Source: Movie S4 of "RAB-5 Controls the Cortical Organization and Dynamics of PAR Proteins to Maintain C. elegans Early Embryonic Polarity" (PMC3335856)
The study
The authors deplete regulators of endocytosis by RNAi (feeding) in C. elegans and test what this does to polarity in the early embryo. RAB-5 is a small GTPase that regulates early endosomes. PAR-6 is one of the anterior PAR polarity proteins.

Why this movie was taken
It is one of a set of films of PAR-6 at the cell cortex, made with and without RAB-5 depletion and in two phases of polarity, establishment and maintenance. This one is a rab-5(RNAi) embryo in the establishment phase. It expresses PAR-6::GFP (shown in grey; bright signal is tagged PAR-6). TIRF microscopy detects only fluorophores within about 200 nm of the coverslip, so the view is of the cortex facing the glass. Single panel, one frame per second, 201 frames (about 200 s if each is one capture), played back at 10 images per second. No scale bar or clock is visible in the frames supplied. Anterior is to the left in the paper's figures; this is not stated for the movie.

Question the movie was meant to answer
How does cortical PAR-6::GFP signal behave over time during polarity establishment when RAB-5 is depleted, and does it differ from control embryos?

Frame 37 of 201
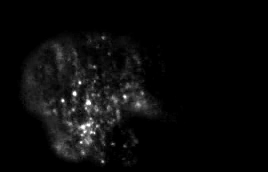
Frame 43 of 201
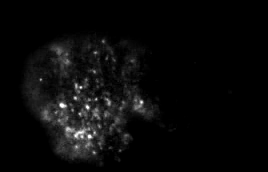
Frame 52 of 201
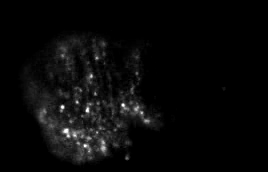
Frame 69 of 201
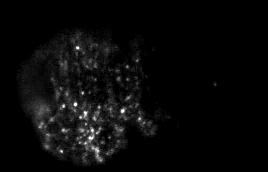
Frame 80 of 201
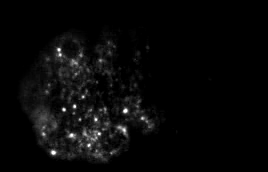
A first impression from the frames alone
PAR-6 gathers and disperses at nearly the same site about every 45–55 s, often followed by transverse files. Seen: PAR-6 concentrates on the furrow flank around frames 37–46, 91–103, 137–144 and 177–194, then opens up or thins each time. The centres of these episodes are about 43–57 s apart. Transverse files follow three of them, near frames 46–52, 109 and 148–155. The site stays near one place in the cell outline while individual clusters drift through it. The summary says this embryo has no clear rhythm because it looked at axial swings; the rhythm may instead appear as local gathering. Inference: a pulsatile actomyosin (RhoA-type) oscillator could still run at about the reported wild-type period (44 s) but act as a focal contraction rather than a coherent axial swing. The two strongest masses come at the second and fourth episodes, but four cycles are too few to claim alternation. Periodic contact with the glass could mimic the pattern.

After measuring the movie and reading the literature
Four uneven polarity-protein gatherings, no proven rhythm
In one worm embryo lacking RAB-5, the polarity protein PAR-6 gathers into a brighter patch near the edge of the glass-contact zone four times, but tests do not show that the timing is regular, that the place is special at those times, or that most gatherings are contractions.

PAR-6 marks the anterior cortex of the one-cell worm embryo and is carried by cortical flow. The first reader saw it gather and disperse about every 45–55 s near one place in a RAB-5-depleted embryo, and suggested a RhoA-type pulse generator acting as a focal contraction.

The tests that this needs mostly came out against it. The autocorrelation at 46 s is 0.28 over the whole film but only about 0.10 once the last 45 frames, with their near-blackout and rebound, are left out. Slow random fluctuation gives as high a value in 5–10% of trials, and the spectral result is not significant after allowing for the choice of window. The recurrent place is no more recurrent at the four peaks than at random times (p=0.30), because PAR-6 is usually densest there. Local convergence explains brightening over the whole film (r=0.72), but not significantly before frame 149 (r=0.29, p=0.14). Transverse lines occur before the first gathering too.

What remains is four of four real concentration maxima, at frames 40, 100, 148 and 192. They are unlike each other. I followed a ring of cortex for 20 s up to each. Three of four shrank by a quarter or so and one did not shrink, but none lies outside what random patches do. Two of four gained more signal than random patches, and in those two the gain far exceeds any area change: recruitment, closer contact or optics must contribute. Only the second shows puncta visibly converging, merging and then being pulled into lines. The fourth follows a near-blackout, and a step in sharpness occurs at frame 176. Some left-side regions brighten with that step, but the middle does not and the right dims, so a uniform focus change is not shown either.

Wild-type establishment shows five weaker, more scattered maxima. Two of the four here exceed its highest level. With one embryo per genotype, no RAB-5 effect can be claimed.

The source paper's passages and TIRF figure do not describe or plot this; it reports puncta lifetimes, and normal NMY-2 speed in establishment. Pulsed foci at about 30 s are known (PMC5354522), as is PAR-6 moving with cortex (PMC10238861). I commit to irregular ordinary convergence mixed with contact or recruitment changes; mechanism is inferred, not seen. PAR-6 with a membrane dye and NMY-2, in several embryos of each genotype, would decide it.

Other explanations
1. Contact or focus change as sole cause, about 0.25. For: near-blackout at 156-171; left-side regions brighten together with the flank at 175-176 (11.8 to 15.8; 12.5 to 16.5), as does the off-cell region (0.9 to 1.6). Against: mid is unchanged (17.8 to 17.7), right falls (4.0 to 2.1), the off-cell change reverses by 177; puncta merge in E2. Needs a membrane dye; cannot be run.
2. Patchy material drifting through a fixed window, about 0.1. For: site drift of 6.6, 12.2 and 39.9 px in y between episodes. Against: moving patches gain signal in E2-E4 (3 of 4; only 2 beyond the null).
3. A true local clock near 46 s, about 0.05. For: whole-film autocorrelation peaks at 46 and 89-91 s. Against: it falls to 0.10 without the end of the film, surrogates match it, divergence is not periodic, the site is no closer than at random times.
The timing itself is compatible with chance (red noise) under any of these. A codec refresh at 176 is not excluded; the blockiness check was inconclusive.

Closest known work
PMC5354522 (opened in passages), nearest: pulsatile myosin foci and flow in the C. elegans zygote, autocorrelation period about 30 s, RhoA pacemaker. Same cell and type of analysis; differs in marker, genotype, number of embryos and period. There 12 of 25 non-RNAi embryos had no detectable second autocorrelation peak and were excluded, so failure to detect rhythm in one embryo does not refute a pacemaker either.
PMC10238861 (opened in passages): PAR-6 is advected by local cortical flow; predicts E2-type gathering.
PMC13630317 (opened in passages): myosin foci joined by contracting bundles that make ruffles; a plausible background for transverse lines.
PMC6776615 (opened in passages): centripetal flow moves anterior PARs at a later stage.
PMC3335856 (source, passages and figures).
Left as new: only that PAR-6 gathered more strongly in this one rab-5(RNAi) embryo (2 of 4 episodes) than in one wild-type film. Specialist papers on RhoA-pulsed contractions in this embryo were not found in the open search.

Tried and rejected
Whole-film autocorrelation as proof of rhythm: lost on trimming. Band power: p=0.07-0.10 after window choice. Divergence as the driver: correlation is not significant before frame 149. Same-site recurrence: p=0.30 against random times. Compaction: 0 of 4 outside random patches. Files as an aftermath: also present at 18 and 36. Blockiness check for codec refresh: inconclusive.

